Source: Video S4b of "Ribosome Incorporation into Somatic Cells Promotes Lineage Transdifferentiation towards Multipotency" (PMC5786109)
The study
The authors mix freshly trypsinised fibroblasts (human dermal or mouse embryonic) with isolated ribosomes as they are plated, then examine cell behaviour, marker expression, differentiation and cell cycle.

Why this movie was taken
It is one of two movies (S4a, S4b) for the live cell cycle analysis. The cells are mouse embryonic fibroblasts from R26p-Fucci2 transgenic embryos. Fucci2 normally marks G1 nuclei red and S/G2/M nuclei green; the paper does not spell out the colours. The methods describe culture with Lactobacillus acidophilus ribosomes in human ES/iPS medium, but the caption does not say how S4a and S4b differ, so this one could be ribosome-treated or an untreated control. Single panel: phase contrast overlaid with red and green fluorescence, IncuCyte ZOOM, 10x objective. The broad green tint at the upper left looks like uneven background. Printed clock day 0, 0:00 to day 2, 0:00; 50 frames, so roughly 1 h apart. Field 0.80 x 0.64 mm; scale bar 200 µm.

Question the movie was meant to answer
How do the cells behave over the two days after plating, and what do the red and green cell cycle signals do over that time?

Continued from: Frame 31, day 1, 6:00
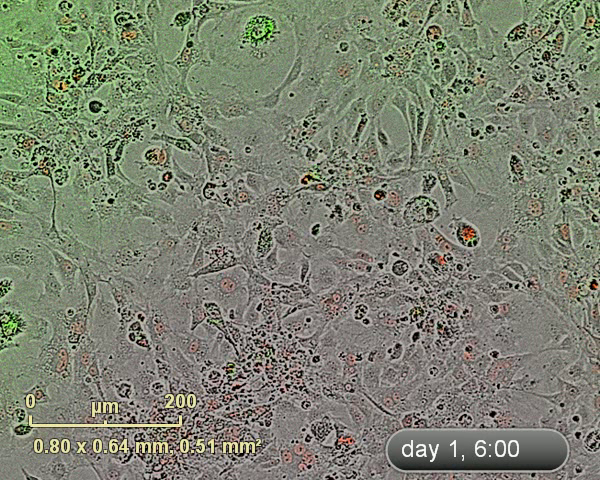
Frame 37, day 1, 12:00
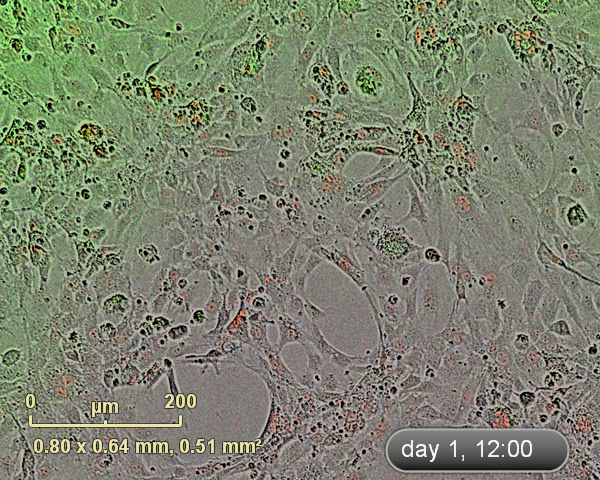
The fibroblasts are keeping their sheet in dynamic balance, closing some openings while tension pulls others apart. The views at 7:00, 8:00, 11:00 and 12:00 show the area seen at 1:00-5:00, and 10:00 shows that of 6:00. In the first, the rounded gap that was 150 µm wide at 4:00 had narrowed around a round cell by 7:00 and was covered by thin cells at 8:00. Another opening, about 130 µm wide at 7:00, is occupied by broad, thin cells by 12:00. Lamellipodial spreading from the rims probably closed both. Yet two smooth-rimmed openings now lie side by side where the sheet was covered at 8:00: one about 105 by 130 µm, which has widened since 11:00, and a larger one of roughly 150 µm. Failed cell or matrix adhesions, followed by rim contraction, would explain this.

In the second area, the large, patchy red cell persists to 10:00 without dividing, which argues against mitosis. Faint Cdt1-positive nuclei remain in flat cells, consistent with G1 or quiescence. Mixed red and green signal lies in granular clumps, favouring autofluorescence or dying cells over a G1/S transition; nuclear geminin remains unconvincing.

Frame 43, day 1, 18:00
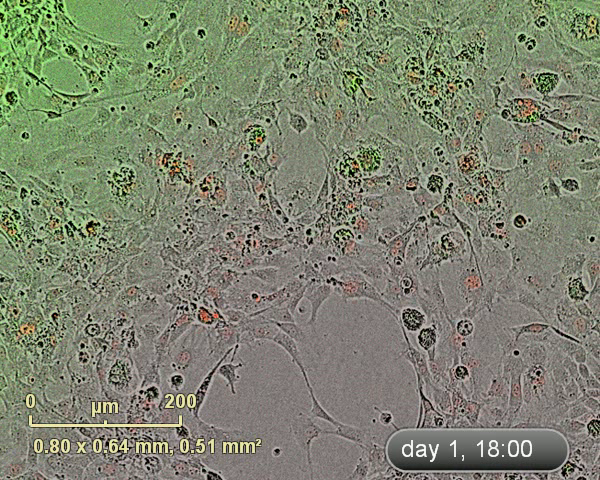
The fibroblast sheet is losing ground where tension is strongest: two neighbouring openings have become one space about 280 µm across. Veiled granular cells confirm the same area at 12:00, 13:00, 15:00, 16:00 and 18:00. The band of cells between the openings was still broad at 13:00 but had thinned to a stretched strand by 15:00, so most of the failure was fast. Cells probably detached or retracted from that band, shifting load onto the few still anchored. The strand survives to 18:00, ending in flat, branched cells that may be starting to bridge the bare surface. Meanwhile, a smaller gap below a veiled cell has been covered, so local spreading continues.

Discrete Cdt1-positive nuclei persist in flat cells, fitting G1 or quiescence. Some lie in close pairs, which could mean binucleate cells, neighbours or recent daughters; hourly, shifting views could miss mitosis. Green remains granular, without convincing nuclear geminin.

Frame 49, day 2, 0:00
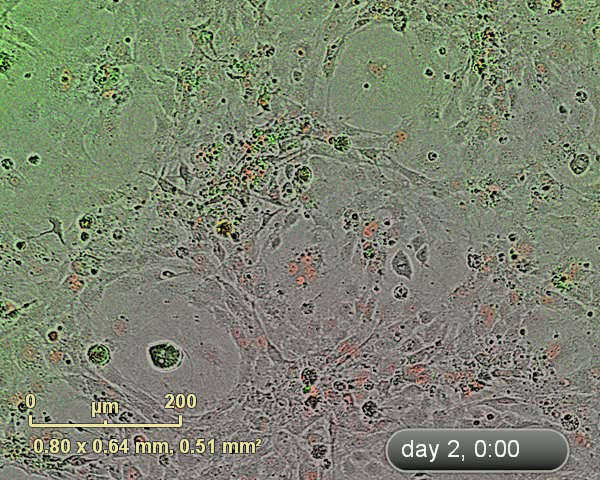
The fibroblast sheet is healing its largest breach, so the loss of ground I described at 18:00 was temporary. The opening was largest near 19:00, nearly 290 µm across. About three quarters of that space still looked bare at 20:00, a little over half at 22:00 and a third at 23:00, as flat, branched cells and then thin sheets spread into it. Bare surface probably released cells to push Rac-driven lamellipodia inward, faster than rim tension could pull back.

At 21:00 two smooth, rounded cells, roughly 17-23 µm across, each carry a single dark bar across a clear interior, as chromosomes aligned at metaphase would. They are the best candidates for division in this movie, although their outcome leaves the view. Neither shows detectable geminin, which should still be present at metaphase, so this display may simply miss the reporter.

The cells at 0:00 cannot be confidently matched. Two smooth-rimmed areas there, about 120 and 190 µm across, contain Cdt1-positive nuclei, so very thin cells probably occupy them. Near the centre, about five Cdt1-positive spots cluster together, suggesting a multinucleate cell or crowded neighbours.

The cells thus end as a spread, mostly Cdt1-positive or unlabelled sheet that may include a few dividing cells.

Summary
Mouse embryonic fibroblasts rebuilt a tissue-like sheet from detached cells, probably through competition between matrix adhesion, cell-cell cohesion and actomyosin tension. At 0:00 nearly all were round, as expected after trypsin. A minority spread by 1:00, while others gathered into clusters; a chain of about 350 µm at 3:00 had split into anchored groups by 5:00. By 10:00 cords and star-shaped hubs formed a network, and between 11:00 and 13:00 two neighbouring structures fused into one hub. The view jumps, but it returns to the same two areas, so spreading can be followed in place: bare-looking surface fell from about 14-16% (14:00-17:00) to a few per cent by day 1, 6:00-8:00. Openings still formed and healed: one gap closed between 4:00 and 8:00 on day 1, and a later tear reached nearly 290 µm at 19:00 and was about two-thirds covered by 23:00. Many flat cells kept Cdt1-positive nuclei at day 2. Two rounded cells at day 1, 21:00 look like metaphase.

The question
This movie answers the question partly. Cell behaviour is clear: rounded cells (0:00) clustered (5:00), formed a network (10:00-18:00) and flattened into a sheet (day 1 onward). Red persisted throughout, and discrete red spots became more numerous per view as clusters flattened, so many cells look G1-like or quiescent. Green was mostly granular and outside nuclei, suggesting autofluorescence, and no wave of S/G2/M entry appeared. This does not prove arrest: the two metaphase-like cells carry no visible green, so geminin may be too dim here to register.

The companion movie S4a helps with treatment. Its cells, about 1.8 times denser at 0:00, condensed within hours into compact, rounded masses that persisted to day 2, leaving few flat cells. In mouse adult fibroblasts, ribosomes induce clusters of 100-200 µm, while untreated cells stay attached and form none (PMC11240311). This movie is therefore probably the untreated control, but its label and the density difference leave that unproven.

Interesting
1. Two rounded cells with a single dark bar at day 1, 21:00 suggest that some fibroblasts are dividing unseen by the reporter. Debris or vacuoles could imitate a metaphase plate. Confidence is moderate. A DNA dye and images every five minutes at a fixed position would settle it.

2. Granular cells with wide, thin veils are firmly settled: one stayed within about 30 µm from 10:00 to day 1, 2:00 while reversing its tail, and another from day 0, 17:00 to day 1, 17:00. A round body against the second shrank and disappeared, as if engulfed. They could be settled macrophages or phagocytic, senescent fibroblasts. I am fairly sure they are a distinct form, but not of their identity. F4/80, vimentin and a pH-sensitive dye on dead cells, with unlabelled cells as an autofluorescence control, would help.

3. At day 2, about five Cdt1-positive spots cluster within a broad, flat area. This could be a multinucleate fibroblast formed by cell fusion or failed cytokinesis, or several crowded cells. Confidence is low to moderate. Membrane and DNA staining would establish cell boundaries.

